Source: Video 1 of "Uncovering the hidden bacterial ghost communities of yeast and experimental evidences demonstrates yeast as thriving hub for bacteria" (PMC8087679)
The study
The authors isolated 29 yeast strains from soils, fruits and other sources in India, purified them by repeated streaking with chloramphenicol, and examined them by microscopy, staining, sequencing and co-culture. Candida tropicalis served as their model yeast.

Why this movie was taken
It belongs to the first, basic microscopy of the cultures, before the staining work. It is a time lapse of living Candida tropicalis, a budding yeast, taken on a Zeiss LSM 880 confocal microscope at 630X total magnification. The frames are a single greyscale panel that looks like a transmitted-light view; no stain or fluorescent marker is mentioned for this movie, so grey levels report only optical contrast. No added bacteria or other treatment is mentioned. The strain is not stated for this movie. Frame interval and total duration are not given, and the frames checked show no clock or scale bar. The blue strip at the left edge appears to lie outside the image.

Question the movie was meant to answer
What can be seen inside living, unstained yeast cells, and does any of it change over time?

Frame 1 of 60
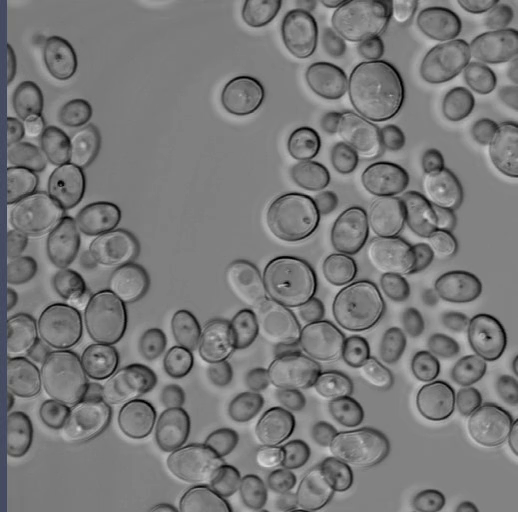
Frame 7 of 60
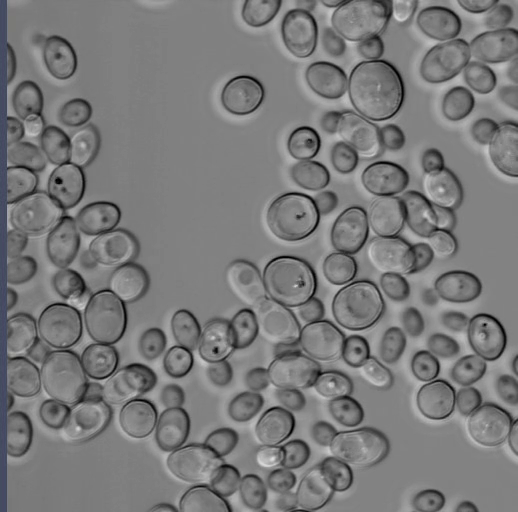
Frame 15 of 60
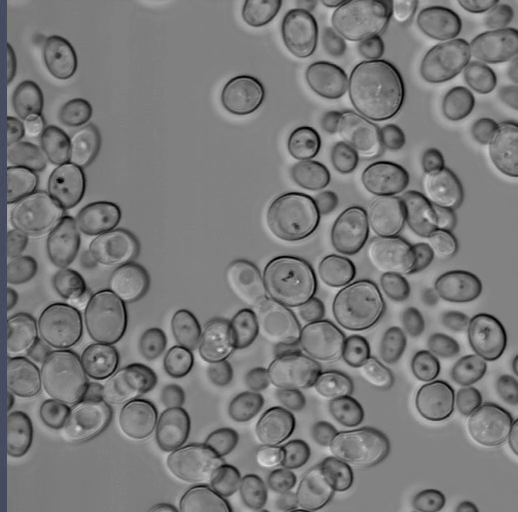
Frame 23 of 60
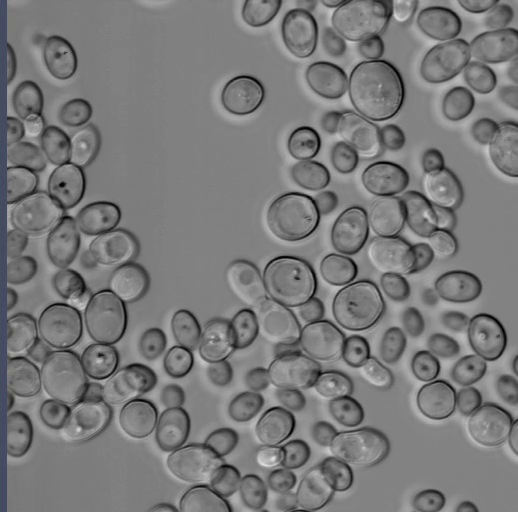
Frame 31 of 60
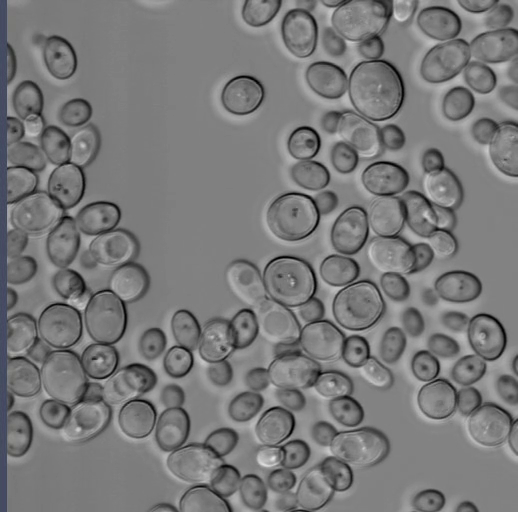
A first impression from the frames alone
Persistent wandering of small bodies inside large rounded compartments of unstained yeast. Seen: bodies change place at nearly every sampled step, reverse direction, and never visibly leave their cell. They show no trend toward settling, loss or multiplication. Known: yeast vacuoles can contain 'dancing' granules, often rich in polyphosphate, moved by Brownian motion. Inference: confined thermal diffusion in watery sap is the simplest reading. Autophagic bodies or internalised microbes could move the same way, so the motion is clear and the identity open.

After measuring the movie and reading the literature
Small bodies jiggle inside yeast vacuoles
In nine measured cells among many unstained Candida tropicalis cells, small bodies wander inside a rounded, vacuole-like compartment, and in the eight cells tracked the motion fits a confined random walk; the paper already reports the movement and reads the bodies as bacteria.

Many yeasts keep a large watery vacuole in which small granules are expected to jitter thermally. The first reader saw such motion in four cells of Movie S1 and proposed confined diffusion. Cause and identity cannot be settled here: there is no membrane dye, no killed-cell control, no marker, and the frame interval is unknown.

The motion is real in all four named cells and clear in nine of ten measured. Grey-level fluctuation inside the named cells is 6.3 to 12.4, against 1.8 to 2.8 in four quiet cells. Frames are not repeated and drift is about half a pixel. Signal is concentrated at the centre of each compartment and close to zero just outside it in eight of eight cells. This matters because the tracker only searches within a drawn circle, so its plateau in displacement is partly imposed. Contrast has no significant trend in seven of eight cells; one rises weakly. Body counts are unreliable, so slow multiplication is not excluded.

The turning angles fit a confined random walk in eight of eight cells, by two tracking methods. Bouncing straight runs of roughly matched speed are rejected by both methods in seven of eight and by one method in the last. In two cells, including the outlying one, positions are almost independent between frames, and a second statistic sits at the edge of the band. Runs shorter than a frame would be missed.

Both other movies show a wandering body, in one cell each. In Movie S2 it is bright in the green stain display, compatible with polyphosphate or nucleic acid. I withdrew two sharper claims about that movie's colours, because the grey contrast in the blue plane follows the green signal everywhere, including outside the yeast. In Movie S3 red signal stays on the moving body, so a bacterium carried passively remains possible. Motion alone does not separate granule from microbe.

The paper already reports the movement: it prompted the study and is the legend of Movie S1. Figures S1, 6, 7 and 8 show still images. Similar fast-moving bodies are published for other Candida and for Wickerhamomyces. What is left as new is a small measurement: the tracked motion looks passive, so it is not itself evidence of life. Fast imaging with a vacuolar dye, polyphosphate-specific and FISH staining of the same cells, and a body-free strain would decide the identity.

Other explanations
1. Internalised bacteria moved thermally, about 30% for Movie S1. For: the paper's 16S FISH and sequencing; in Movie S3 red signal stays on the one moving body (offset 3.1 px, shuffled 16.0; 3 of 3 outside specks have no red). Against: Movie S1 carries no marker; Fig 6 FISH signal often fills whole cells; no uninfected movie at Movie S3 settings. The motion test does not separate this from granules.
2. Self-propelled bacteria, about 5%. Against: matched-speed straight runs rejected by both methods in 7 of 8 cells. Not excluded below one frame.
3. Particles above or below the cells, <3%. Against: 0-0.2% of pixels active just outside the circle in 8 of 8.
4. Drift, focus or repeated frames, <2%. Against: 4 quiet cells and distinct frames.
5. Active cytoplasmic stirring, about 5%. Against: signal is near zero outside the compartment; not tested by inhibition.

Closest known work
PMC8087679 (source, opened): the same movie and movement; reads the bodies as bacteria and does not track them. This is the nearest.
PMC10311912 (opened at matched passages): fast-moving bacteria-like bodies in the vacuole of Wickerhamomyces anomalus, with video and electron microscopy; different yeast, read as bacteria.
PMC10852334 (opened at matched passages): fast-moving BLBs in Candida vacuoles, stills over 38 s and a video; read as H. pylori.
PMC7350375 (opened at matched passages): BLBs in C. albicans after co-culture; cites rapidly moving BLBs in gastric Candida from 1998.
PMC10594515 (opened at matched passages): DAPI staining of polyphosphate in C. tropicalis, with emphasis on the cell surface; no wandering granules in the passages read.
PMC7203516 (opened at matched passages): green-yellow DAPI-polyphosphate emission in bacteria; lipid inclusions also emit, faintly.
PMC5617969 (opened at matched passages): autophagic bodies in the yeast vacuole.
Left as new: only the motion statistics (confined random walk in 8 tracked cells). 'Dancing' granules in yeast vacuoles are known from memory; my searches did not find an open paper to cite for them.

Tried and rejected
Withdrawn after checking: (a) that in Movie S2 the transmitted-light body is the green one. Green-to-blue-plane offset was 3.6 px against 14.3 shuffled, but the blue plane changes with green everywhere: mean change 30.5 in vacuole, 27.7 in cytoplasm and 22.9 outside when green jumps, against 6.9-15.8 when it does not. Display or compression crosstalk can produce this coincidence. (b) That red was scanned separately from green. Frame 4 has a green rod and a red shape 52 px away, but the blue-plane signal at the rod (22.0) is like that of other stray green objects (18-21), so it is not independent evidence of a transmitted image. Only frames 4 and 5 have stray red, while about 20 frames have stray green. Two separate objects remain possible.
Red against green in the vacuole: 9.2-10.2 px, shuffled 12.2-12.8, p 0.003-0.063; red against blue plane p 0.001-0.37 by threshold: undecided. The red detection in a check was too loose (80 of 80 frames).
The first run simulation matched the speed of few cells and was replaced by a check. Settling, loss: no consistent trend. Diffusion coefficient: not possible.

